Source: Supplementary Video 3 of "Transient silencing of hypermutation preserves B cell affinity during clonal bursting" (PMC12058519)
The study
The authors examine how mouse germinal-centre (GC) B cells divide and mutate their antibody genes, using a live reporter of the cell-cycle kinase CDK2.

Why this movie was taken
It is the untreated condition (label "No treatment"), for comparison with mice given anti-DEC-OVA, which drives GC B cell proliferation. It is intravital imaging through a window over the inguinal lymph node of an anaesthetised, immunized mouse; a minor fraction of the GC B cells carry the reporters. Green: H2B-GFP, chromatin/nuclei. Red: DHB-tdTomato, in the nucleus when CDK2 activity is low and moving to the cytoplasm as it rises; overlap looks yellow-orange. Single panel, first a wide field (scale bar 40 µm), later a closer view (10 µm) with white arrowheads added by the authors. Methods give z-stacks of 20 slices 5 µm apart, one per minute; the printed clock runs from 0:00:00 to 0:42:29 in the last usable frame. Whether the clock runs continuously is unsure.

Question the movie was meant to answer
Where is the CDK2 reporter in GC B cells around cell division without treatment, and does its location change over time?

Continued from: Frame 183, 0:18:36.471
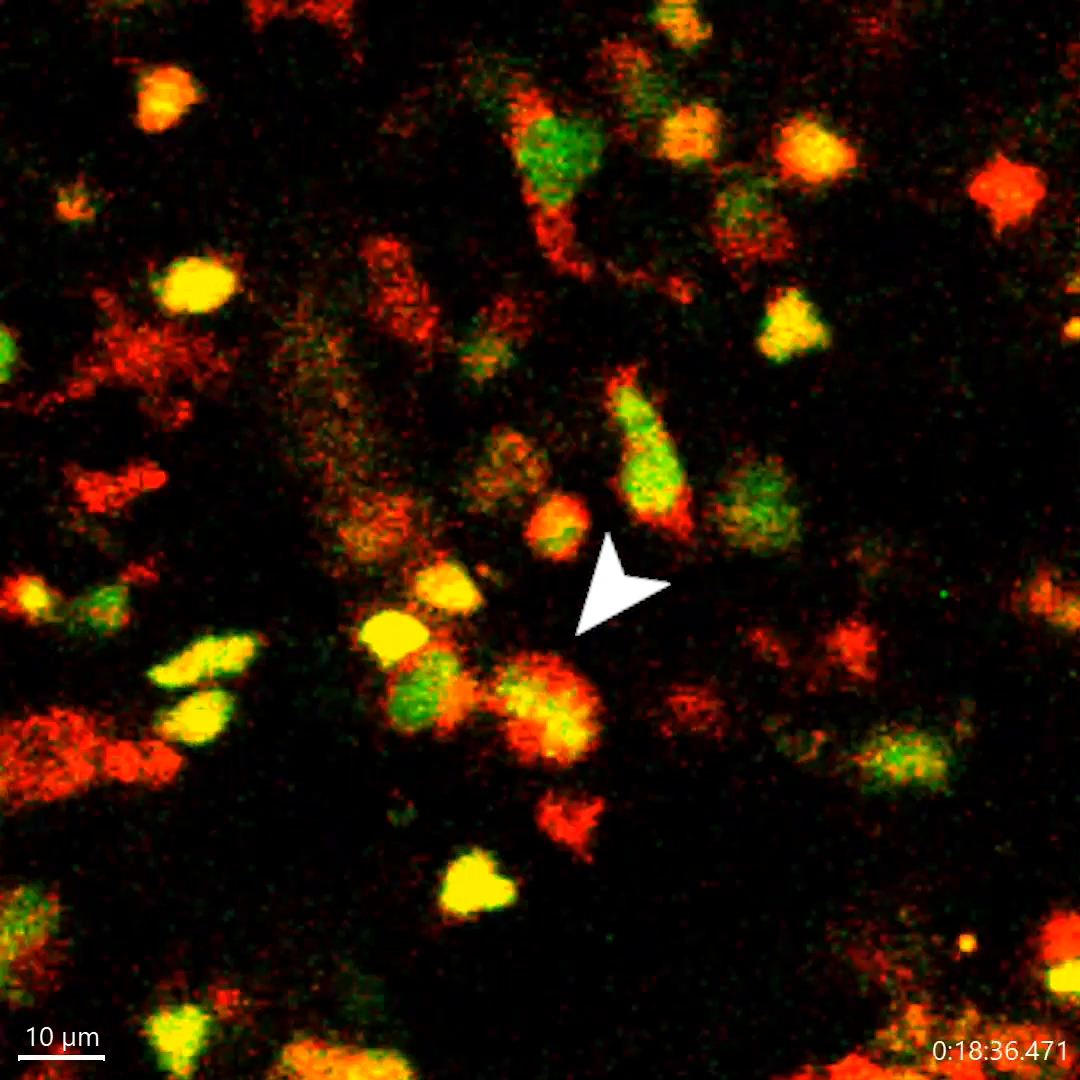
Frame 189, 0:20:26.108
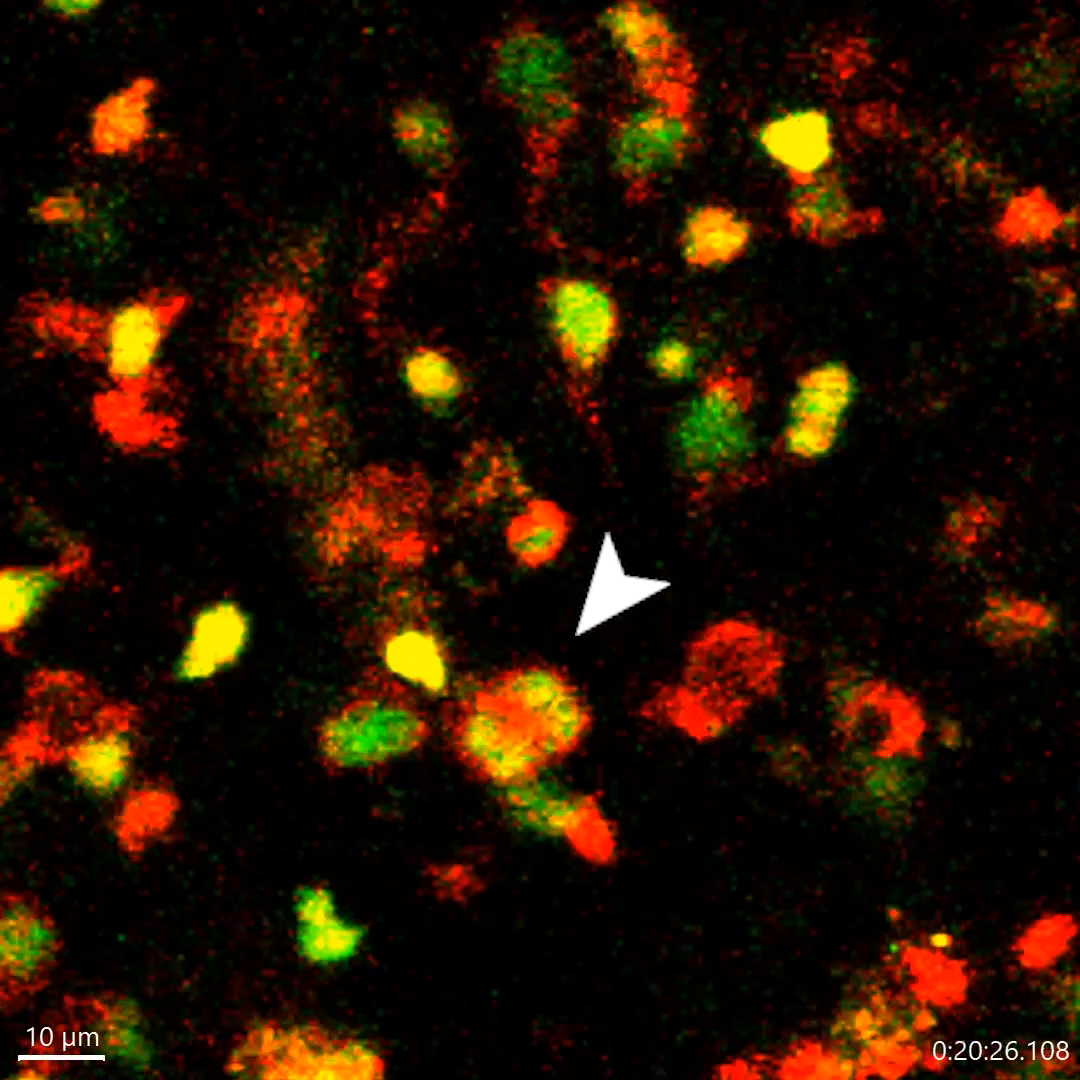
The arrowed GC B cell has probably entered anaphase, with its sister chromatids moving apart. At 19:13 its H2B is a broad, mottled oval rather than a clear band, perhaps because the plate tilted. By 20:26 two H2B crescents lie on opposite sides of the cell, roughly 8–9 µm apart, with DHB between them. They are separated roughly at right angles to the earlier band, as a spindle pulling chromosomes off that plate would do. A chromosome ring seen down the spindle axis could look similar, and the cell body shows no clear furrow. DHB still mixes with both crescents, so it does not yet report low CDK2 in daughter nuclei.

The stretched cell to its upper right becomes a single compact H2B body and moves about 19 µm, trailing a DHB thread, which supports nuclear squeezing during crawling. A low-CDK2 cell to the left briefly becomes dumbbell-shaped, and a compact body lies nearby by 20:26, more likely deformation than division.

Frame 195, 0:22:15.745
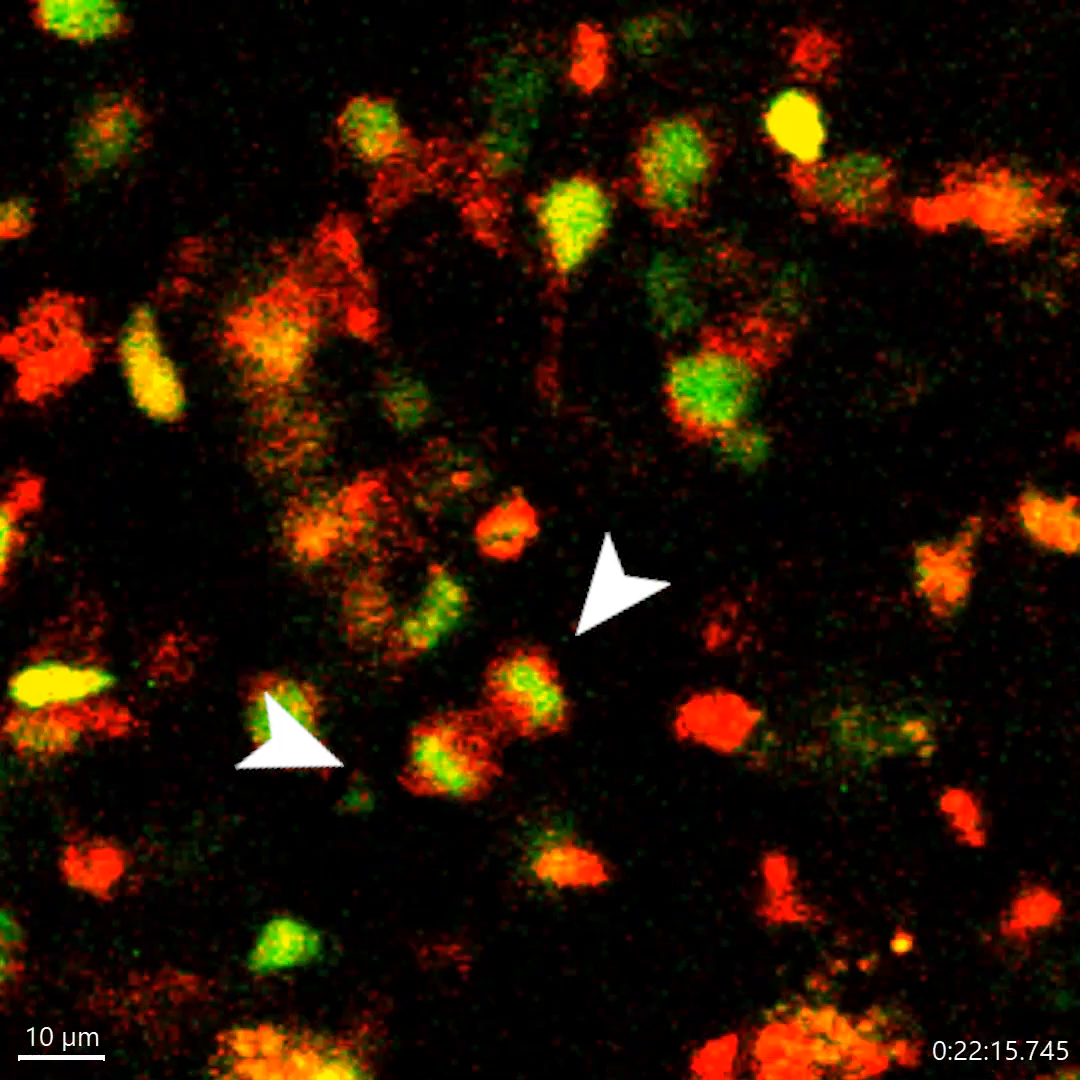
The arrowed GC B cell completes chromosome segregation and is now in telophase or cytokinesis, which settles the division that earlier frames left uncertain. By 21:39 it has elongated, with H2B at both ends and DHB filling the middle. At 22:15 two bodies of similar size, about 10 µm each, are joined only by a narrow DHB-filled waist, as expected from a contracting actomyosin furrow. Their H2B bars lie roughly parallel, across the division axis and about 13 µm apart, so the crescents were separating chromatids rather than a ring.

Each presumed daughter inherits DHB, mostly surrounding its chromatin. This need not mean high CDK2: compact chromatin can exclude DHB until the nuclear envelope reforms and import resumes. Whether DHB enters the nuclei next is the informative test.

Crawling cells contrast with this. To the left, a low-CDK2 cell becomes dumbbell-shaped, then a single spindle, so it was probably squeezing; the tailed cell above advances about 11 µm.

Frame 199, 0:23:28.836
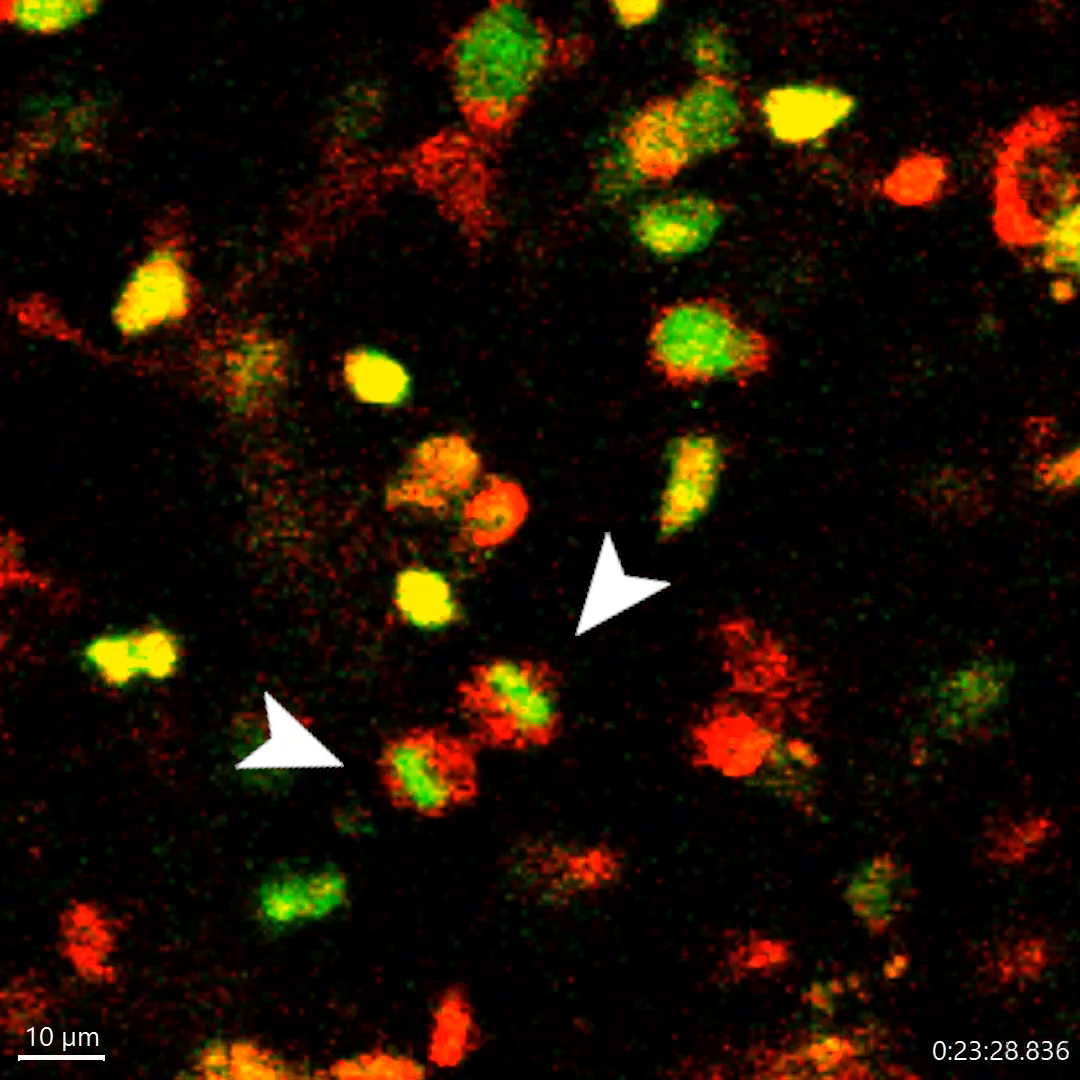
The two new GC B cells are finishing separation but have not returned DHB to their nuclei. Their H2B bars are sharper and about 14–15 µm apart, slightly farther than at 22:15, and the DHB-filled waist has thinned to a narrow contact. Each bar lies toward the outer side of its daughter, with most DHB-rich cytoplasm facing the sister, as expected in telophase after spindle poles have drawn chromatin outward. The bars show less DHB overlap than a minute ago, so DHB is, if anything, more clearly outside. Chromatin is probably still too compact, or import not yet restored, for this to measure CDK2; a true low-CDK2 reading must wait until the nuclei round up. Abscission is not resolved.

Low-CDK2 cells keep crawling around this nearly stationary pair. One above it appears two-lobed at 22:52 and compact by 23:28, and another to the left is dumbbell-shaped again. Both again fit squeezed nuclei rather than division. The rimmed cell higher up retains its high-CDK2 pattern.

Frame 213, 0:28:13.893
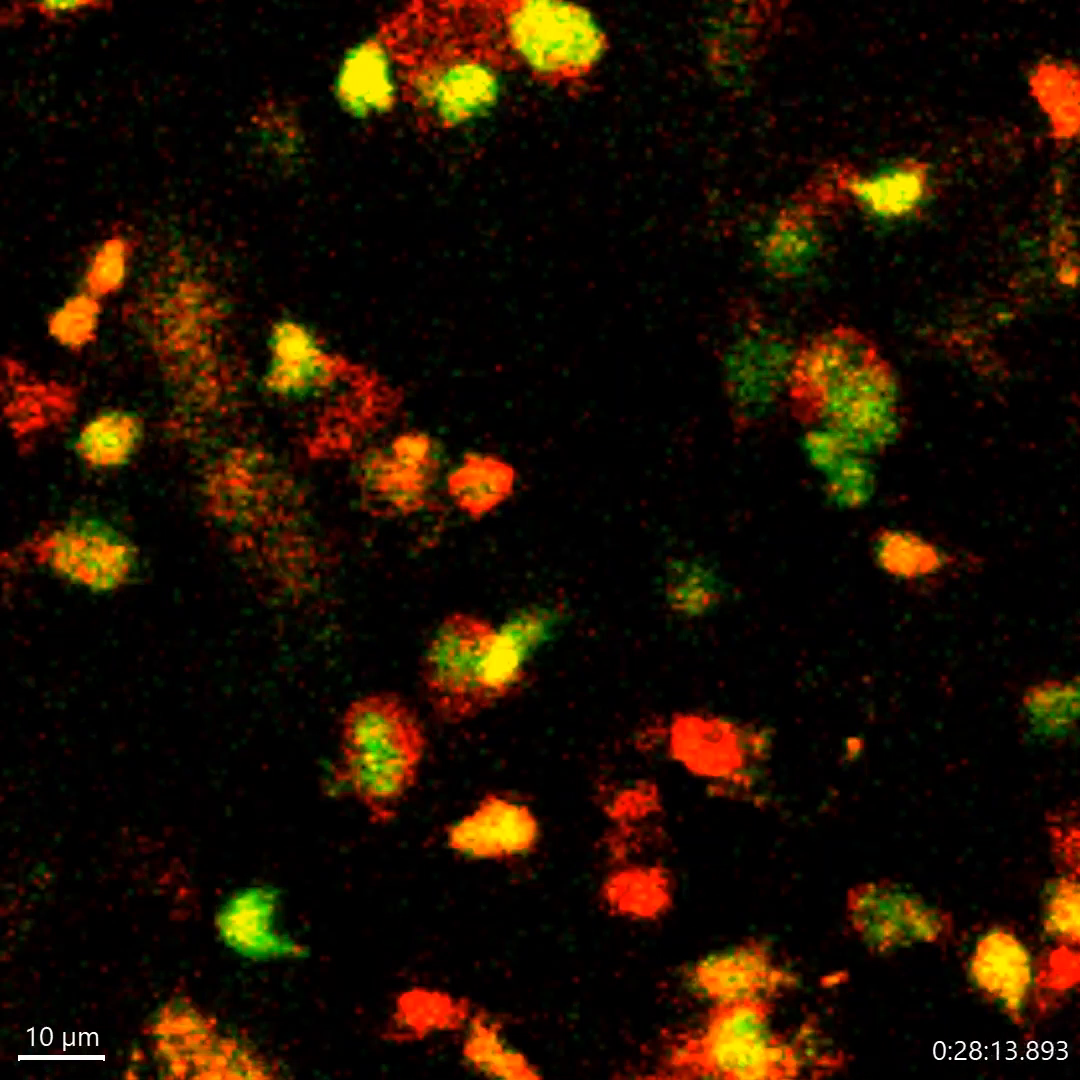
The two daughter GC B cells still hold compact chromatin and have not yet returned DHB to a nucleus that can be read. In the lower daughter the H2B bar persists to 28:13, about 9–10 µm long and under 5 µm wide at half brightness, only a little longer and dimmer than at 24:41, so decondensation is at most beginning. DHB is about as bright over the bar as beside it, far from the clear nuclear excess of low-CDK2 neighbours. CDK2 may remain active, or the nuclear envelope and import may not yet be restored, about eight minutes after anaphase.

The upper daughter cannot be staged: from 25:18 a small cell crosses it, making its bright mixed spot unreliable and hiding its H2B outline. The two stay about 14–15 µm apart and the DHB-filled waist is no longer evident, although a thin bridge could remain.

The rimmed cell above loses its clear rim as another H2B-rich cell arrives beside it. Overlap or early mitosis could explain this, so its CDK2 state is now uncertain.

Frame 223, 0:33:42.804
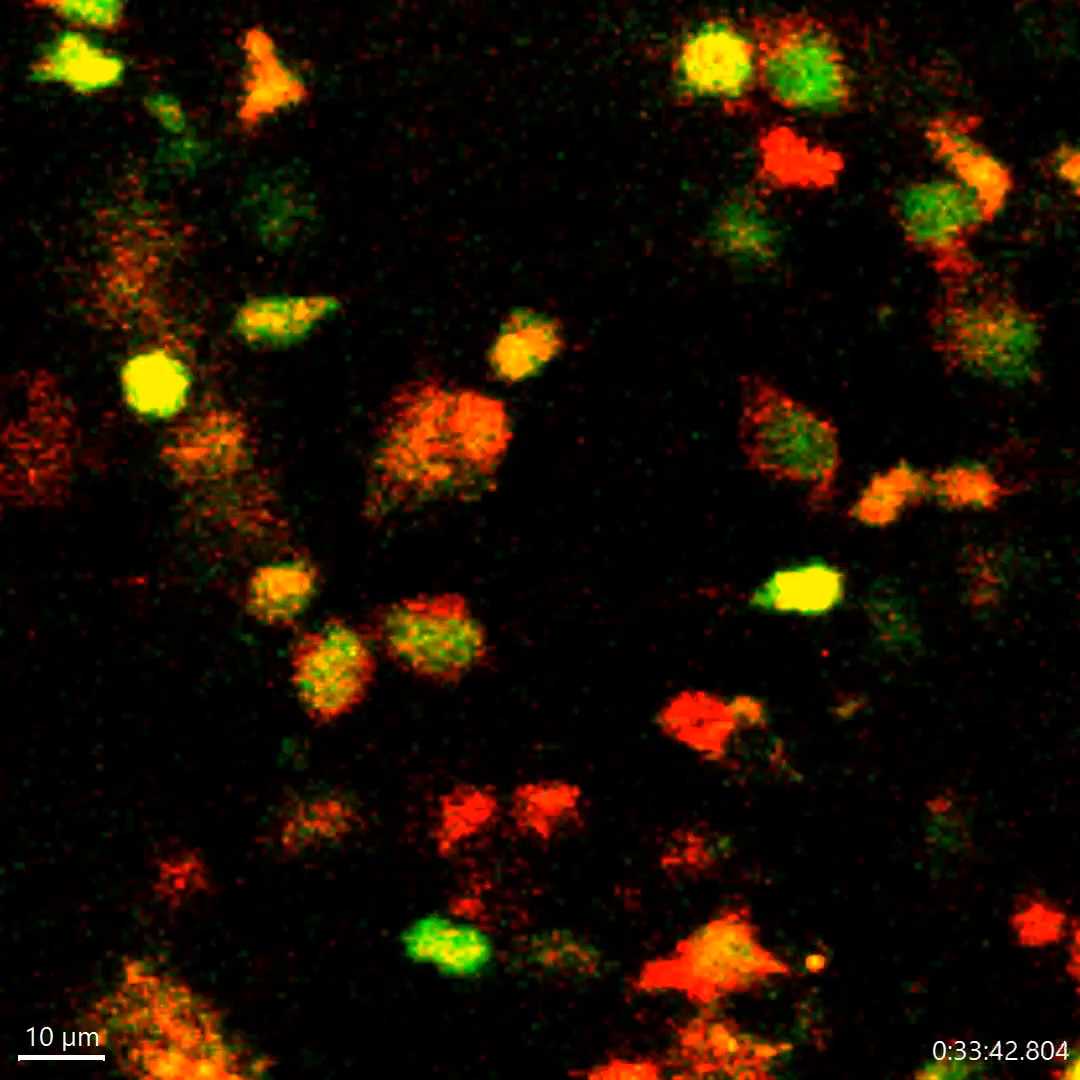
The two daughter GC B cells have probably rebuilt their nuclei and restored import, one slightly before the other. The upper daughter, clear of the crossing cell at 29:19, already has a broad oval H2B nucleus with DHB mixed through it, about nine minutes after anaphase. The lower one still holds a narrow H2B bar inside a DHB-rich rim then; DHB begins to overlap it at 30:25, and by 31:31 the bar has widened to about 6 µm with DHB brighter over it than around it. Chromatin opening and DHB entry therefore coincide in that cell, as expected when a nucleus reforms while CDK2 activity is falling. The upper daughter later shows a DHB-richer cap along one edge at 33:42, and some DHB remains outside both, so I would call them intermediate rather than fully low-CDK2. They stay about 12–14 µm apart and barely crawl.

Below them, an H2B-rich cell moves roughly 20 µm, stretches into two lobes at 32:37 and is compact a minute later, again fitting a squeezed nucleus. Near the former upper rimmed cell, H2B-rich bodies separate, which favours overlap over mitosis there.

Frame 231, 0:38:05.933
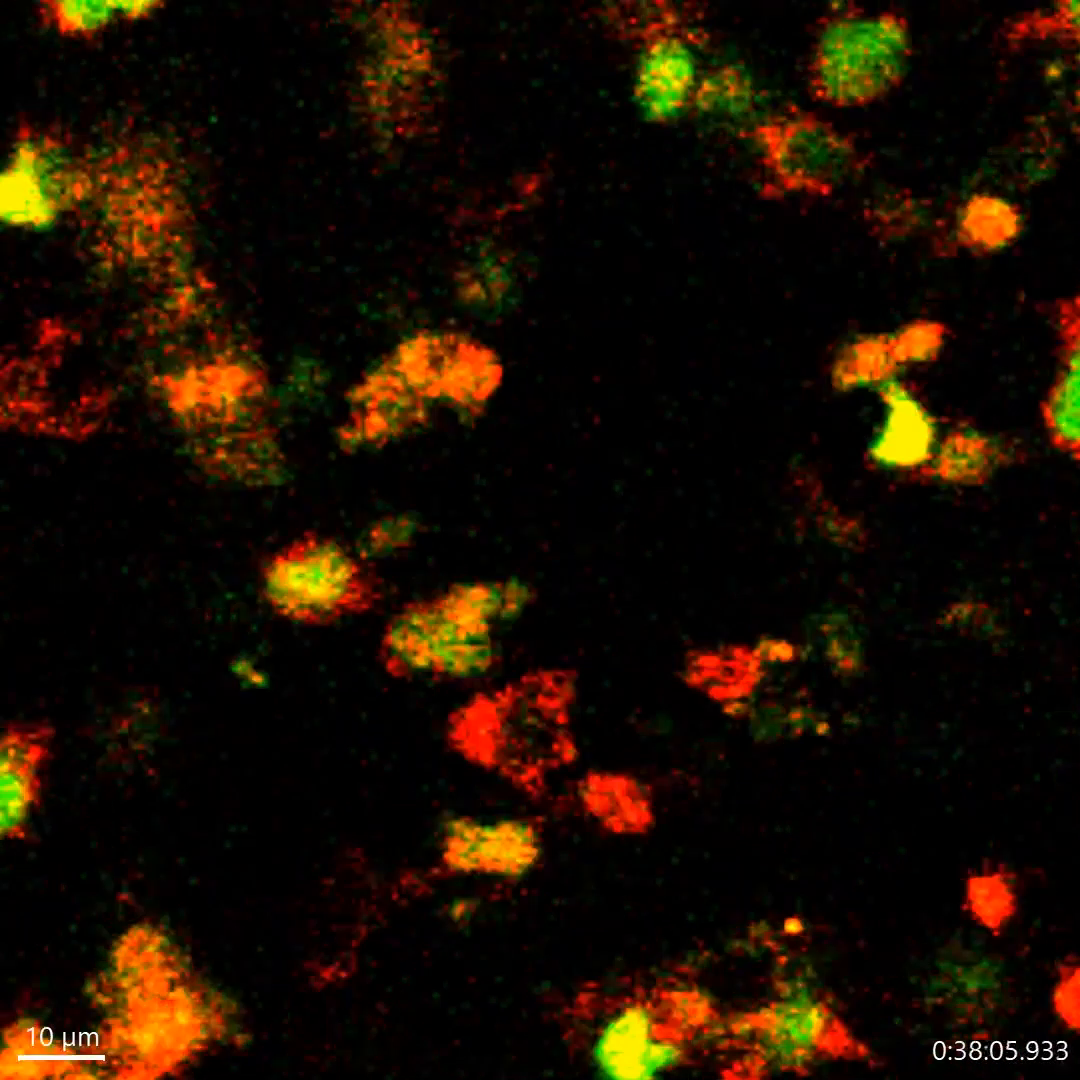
The two daughter GC B cells keep most of their DHB in their nuclei, but the lower-born one wavers before returning. At 34:48 DHB is mixed through its H2B nucleus; at 35:54 and 37:00 a DHB rim is again visible around it, and by 38:05, about 17–18 minutes after anaphase, the nuclear signal is as strong as at any time so far, with a DHB crescent left on one side. A two-minute rise and fall of CDK2 is unlikely, so the rim probably reflects the level at which the moving cell was cut. Its sister is mottled and loses its DHB-rich cap by 34:48, though a small body overlaps it at 38:05. Falling CDK2 in early G1 is the likely cause overall, with some DHB still outside. The daughters draw apart from about 12 to 17 µm by 35:54, then hold that distance, suggesting any bridge is gone or slack.

Just below, a DHB-rich cell crawls past and shows a dark centre inside a DHB ring about 14 µm across, probably high CDK2 with little H2B-GFP. A bright low-CDK2 cell travels roughly 20 µm and bends into a crescent, again a squeezed nucleus. Large granular bodies shift only with tissue drift, fitting resident macrophages.

